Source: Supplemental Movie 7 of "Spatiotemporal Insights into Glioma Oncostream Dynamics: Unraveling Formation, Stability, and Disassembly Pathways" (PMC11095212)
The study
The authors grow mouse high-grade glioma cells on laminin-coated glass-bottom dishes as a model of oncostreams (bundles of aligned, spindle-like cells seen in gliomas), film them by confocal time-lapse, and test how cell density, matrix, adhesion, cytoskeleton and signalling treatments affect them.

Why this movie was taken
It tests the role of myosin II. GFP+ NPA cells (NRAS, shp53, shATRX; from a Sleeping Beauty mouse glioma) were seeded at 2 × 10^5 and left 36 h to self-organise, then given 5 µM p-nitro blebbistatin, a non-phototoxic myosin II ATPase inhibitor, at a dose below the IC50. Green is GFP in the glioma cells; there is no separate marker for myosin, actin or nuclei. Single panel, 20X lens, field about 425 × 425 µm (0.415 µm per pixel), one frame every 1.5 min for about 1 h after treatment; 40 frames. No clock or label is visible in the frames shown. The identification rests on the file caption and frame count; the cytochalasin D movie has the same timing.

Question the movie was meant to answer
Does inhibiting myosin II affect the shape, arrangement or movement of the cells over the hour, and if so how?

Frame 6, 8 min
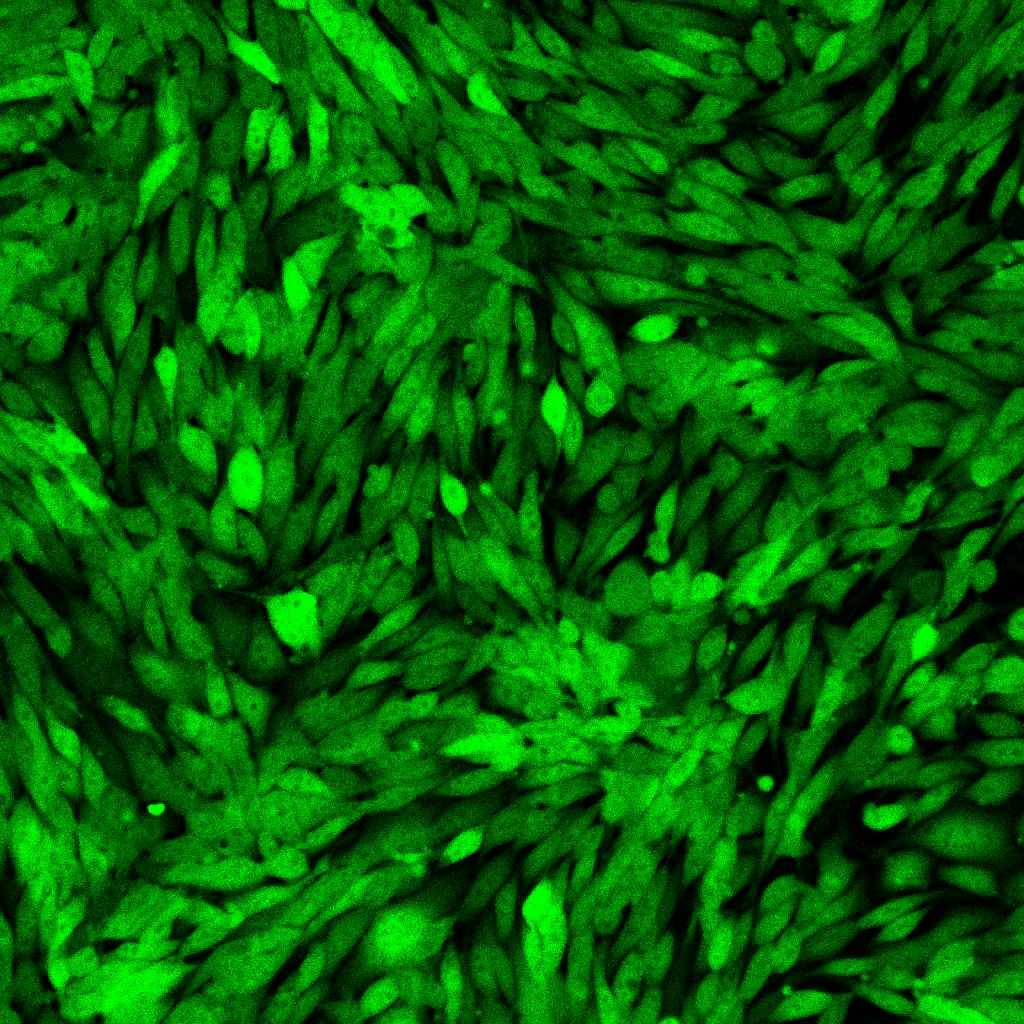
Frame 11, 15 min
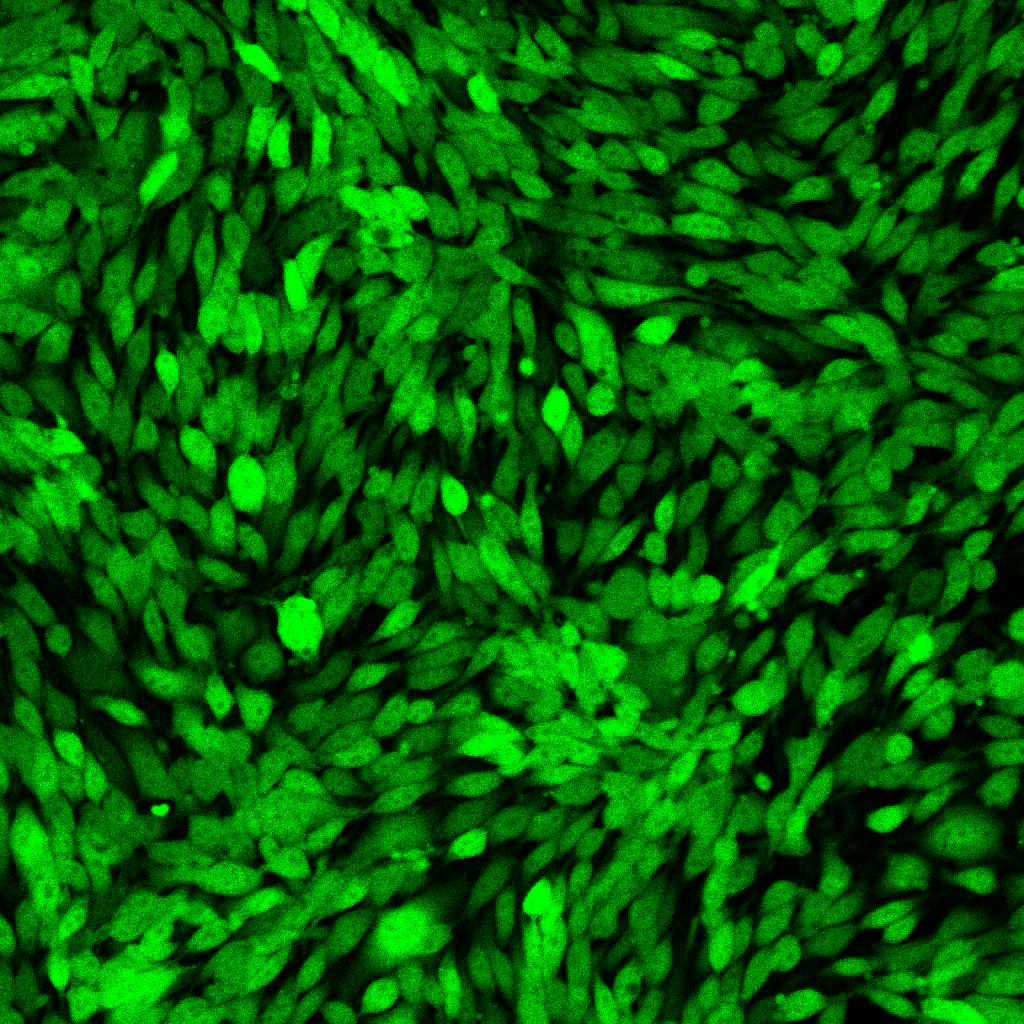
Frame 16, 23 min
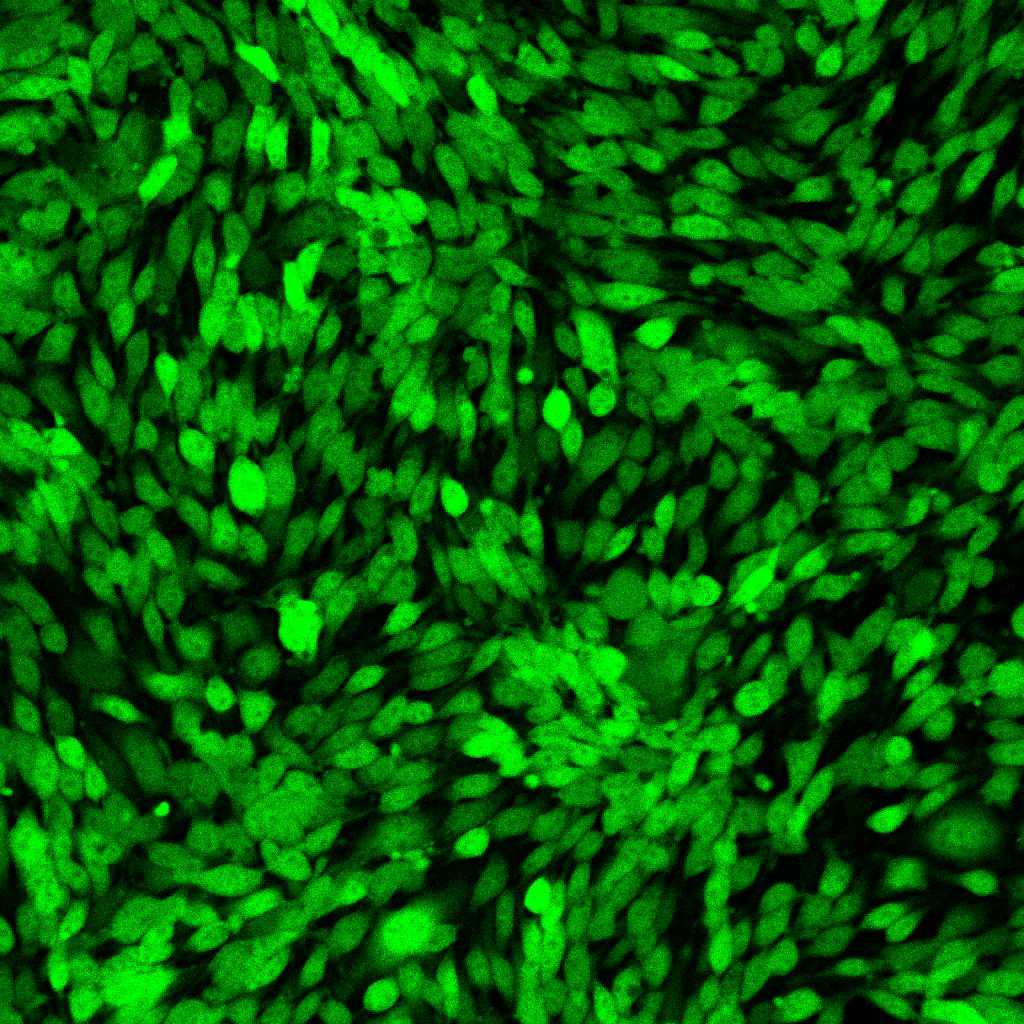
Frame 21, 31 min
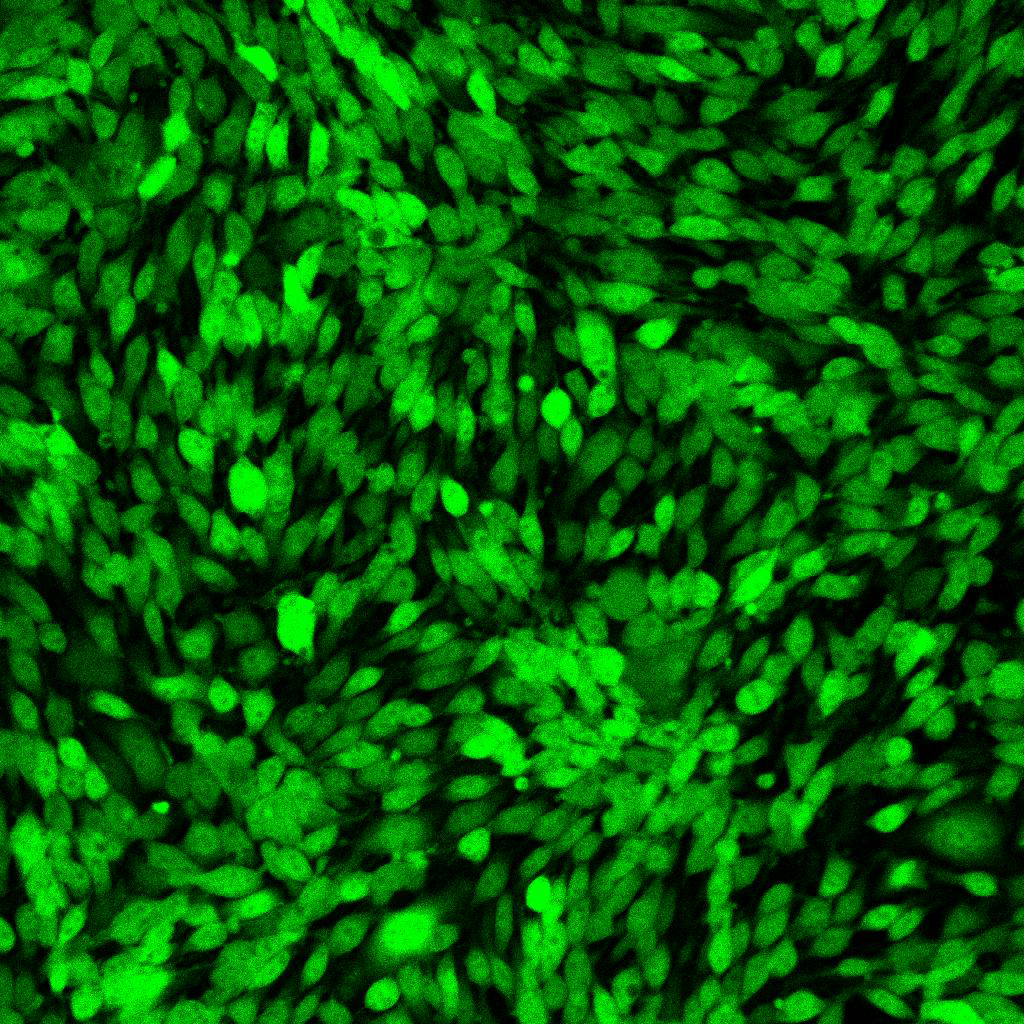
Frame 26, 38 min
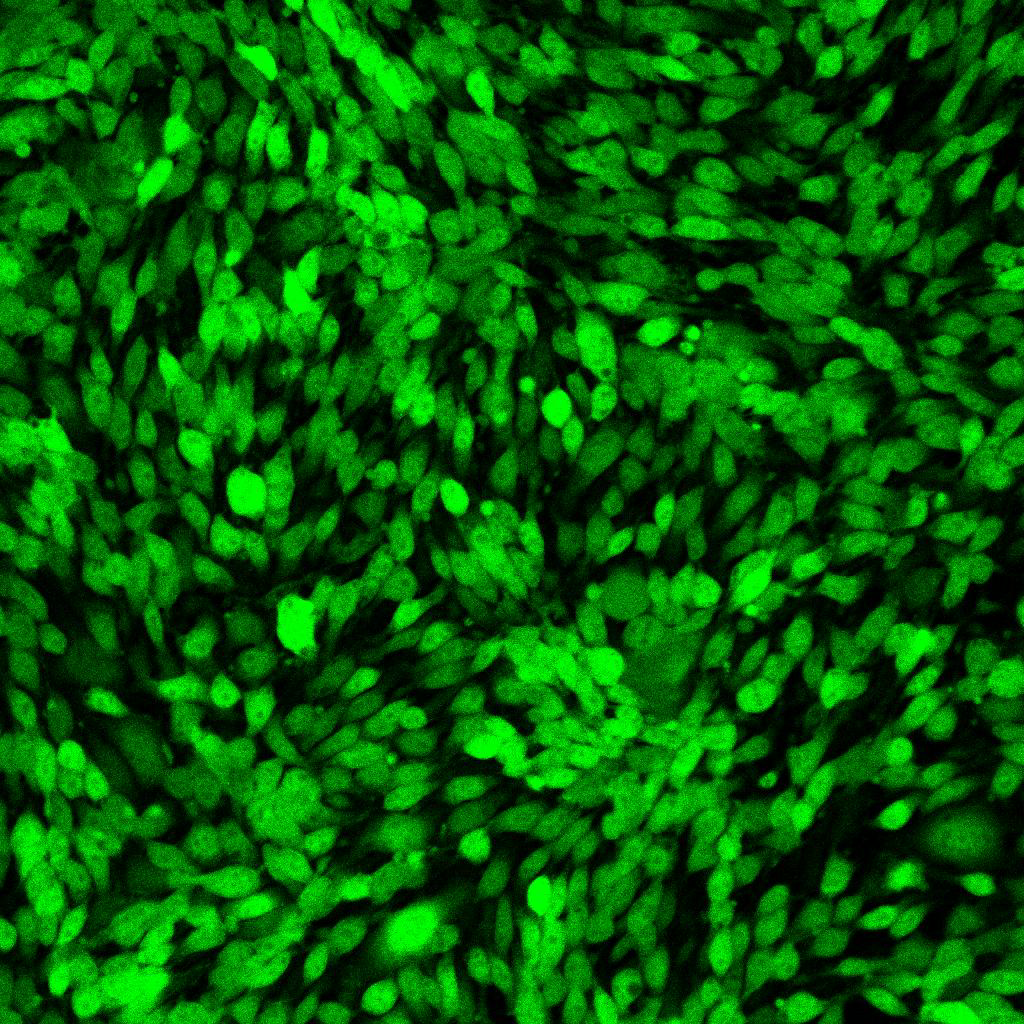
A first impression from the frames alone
Cells shorten into ovals under a myosin II inhibitor, instead of becoming long, thin and tailed. Frames show spindles becoming short ovals after a quiet first few minutes, mostly between about 8 and 20 min, then holding that shape to 60 min without stretching out again. Established knowledge: blebbistatin often leaves attached cells spread, branched or with long unretracted tails, because rear retraction and cortical tension need myosin II. Shortening in place is therefore not the simplest prediction. Inference: adhesion may fail before contractility does, so prestressed cells recoil elastically until the remaining adhesions carry the load. Other options are residual myosin activity, a non-myosin effect of the compound, or a response to handling, temperature, pH or osmolarity. The lag, single fast phase and plateau look like a one-step mechanical relaxation, not an ongoing active process.

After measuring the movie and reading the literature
Glioma cells shorten into ovals, leaving faint footprints
In one movie of crowded spindle-shaped brain tumour cells given a drug meant to block the motor protein myosin II, the cells shorten into ovals within about 20 minutes, but faint material stays where their ends had been, and an actin-blocking drug does nearly the same.

What cannot be settled comes first: there is no vehicle movie at this frame rate, no z-stack, no adhesion or actin marker and no second movie of this treatment. Cause and mechanism are therefore untested.

The shape change itself is real. In this dense sheet of green glioma cells the spindles hold for about five minutes and then shorten to ovals. About 131 of 156 aligned patches are shorter at the end; about 25 are not. Mean length falls from 20 µm to 14 µm by about 20 min and 12.6 µm by 60 min, while width grows from 8 to 9 µm (repeated with a free axis). The change is nearly simultaneous across the field. Drift, bleaching, saturation and repeated frames do not explain it. 'Holding that shape' is a little too strong: gap area stops growing at about 21 min, but length keeps creeping down.

The reading built on it is not supported. First, the response is not peculiar to this inhibitor. Cytochalasin D in a different field gives almost the same length curve, though its gaps keep opening. Three other scorable movies, one a control, do not shorten in their first 1-2 h. Second, 'ovals instead of tails' is doubtful. With the display stretched, new gaps hold faint structured material. Vacated ground stays brighter than gaps dark from the start, and is steady from about 22 to 60 min. I infer that thin ends or sheets remain while the thick body draws in, which argues against adhesion failing first. This has limits: old gaps also brighten, so haze contributes, and the final contrast between vacated and old gaps is the same under cytochalasin D.

Third, lag and decay do not identify a mechanism. The delay from dosing to frame 1 is unknown, and drug entry would give the same curve. A rising focal plane could mimic ovals opening in place. Cell bodies changed neighbour distances, bent and gathered into new clusters, so focus is unlikely to be the whole answer, but a focus test on small spots was inconclusive.

The paper pictures this field in Figure 8A and reports disorganisation and slowing attributed to myosin II, without measuring shape in the panels and passages I saw. The nearest independent paper opened finds that p-nitro blebbistatin lengthens processes in sparse neural progenitors on laminin (PMC8484915). What is left as new is small: the time course, its likeness to cytochalasin D, and the faint footprints, in one field. Vehicle, z-stacks with a membrane marker and washout would decide it.

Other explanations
Percentages are rough; causes can overlap.
1. Adhesion fails first and prestressed cells recoil (the first reader's idea), about 10%. For: lag, then fast decay. Against: residual signal on vacated ground in 2 of 2 drug movies; minutes, not seconds; slow shortening continues. A drug-entry lag gives the same curve. Needs adhesion imaging: not available.
2. Focal plane rises after dosing, cutting flat spindles through their nuclear bulge: about 15% as main cause, more as a contributor. For: field-wide synchrony, in-place ovals, faint edges, signal down 9%, early XY jump; one flat cell looks like a dome coming into focus. Against: 472 of 478 bodies tracked moved a median 2.6 µm relative to the field between frames 4 and 21, neighbour distance change SD 2.85 µm; bodies bend and pack into new clusters, with edges sharp by eye. Normal crawling could also give such displacements. A spot-width focus test was inconclusive. Not excluded.
3. Handling, vehicle, osmolarity or temperature, about 20%. For: no matched vehicle movie; both fast-drug movies share the response. Against: 3 of 3 scorable other movies do not shorten, but at 5-10 min intervals and unknown delay from dosing.
4. Active contraction, off-target action or wrong treatment label, about 10%. Methods list nocodazole at 90 s but no such movie is supplied. Against: Figure 8A shows this field as p-nitro blebbistatin.
5. Duplicate of the cytochalasin movie: excluded (frame-1 correlation -0.004).

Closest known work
PMC11095212 (source, opened): same movie; pictures the ovals and reports disorganisation and slowing. Left over: length-time curve, its likeness to cytochalasin D, and residual signal on vacated ground.
Nearest independent paper opened, PMC8484915: eGFP human neural progenitors on laminin given p-nitro blebbistatin (EC50 3-4 µM) grow longer neurites over hours. Same compound and dose range; differs in being sparse, freshly plated and non-tumour, with opposite visible outcome.
PMC8830533 (opened): in smooth muscle cells blebbistatin prevents agonist-induced area loss; argues against active myosin-driven shortening here if the drug works; different cell and stimulus.
PMC4182637 (abstract only): glioma cells retract protrusions and round with MAZ51 involving RhoA; same shape outcome, different compound.
PMC9232499 and PMC7244185 (abstracts only): oncostreams, and streaming increased by elongated shape; no myosin inhibitor in the abstracts.
I found no opened paper showing oval collapse of a dense glioma sheet under blebbistatin apart from the source; the search was short (8 queries).

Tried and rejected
Uniform XY drift, steady bleaching, saturation and repeated frames (not the cause). Duplicate of the cytochalasin movie (no). Travelling wave of shortening (half-times nearly uniform). One-step relaxation to a flat plateau (fits clearly worse than with continued shortening). Spot width as a focus gauge (most 'spots' are bright cells and widths are inconsistent, so inconclusive). TC-I-15 as an adhesion-loss test (sparse cells, not comparable). Footprint contrast as a blebbistatin-specific sign (absolute levels differ, contrast over old gaps does not).

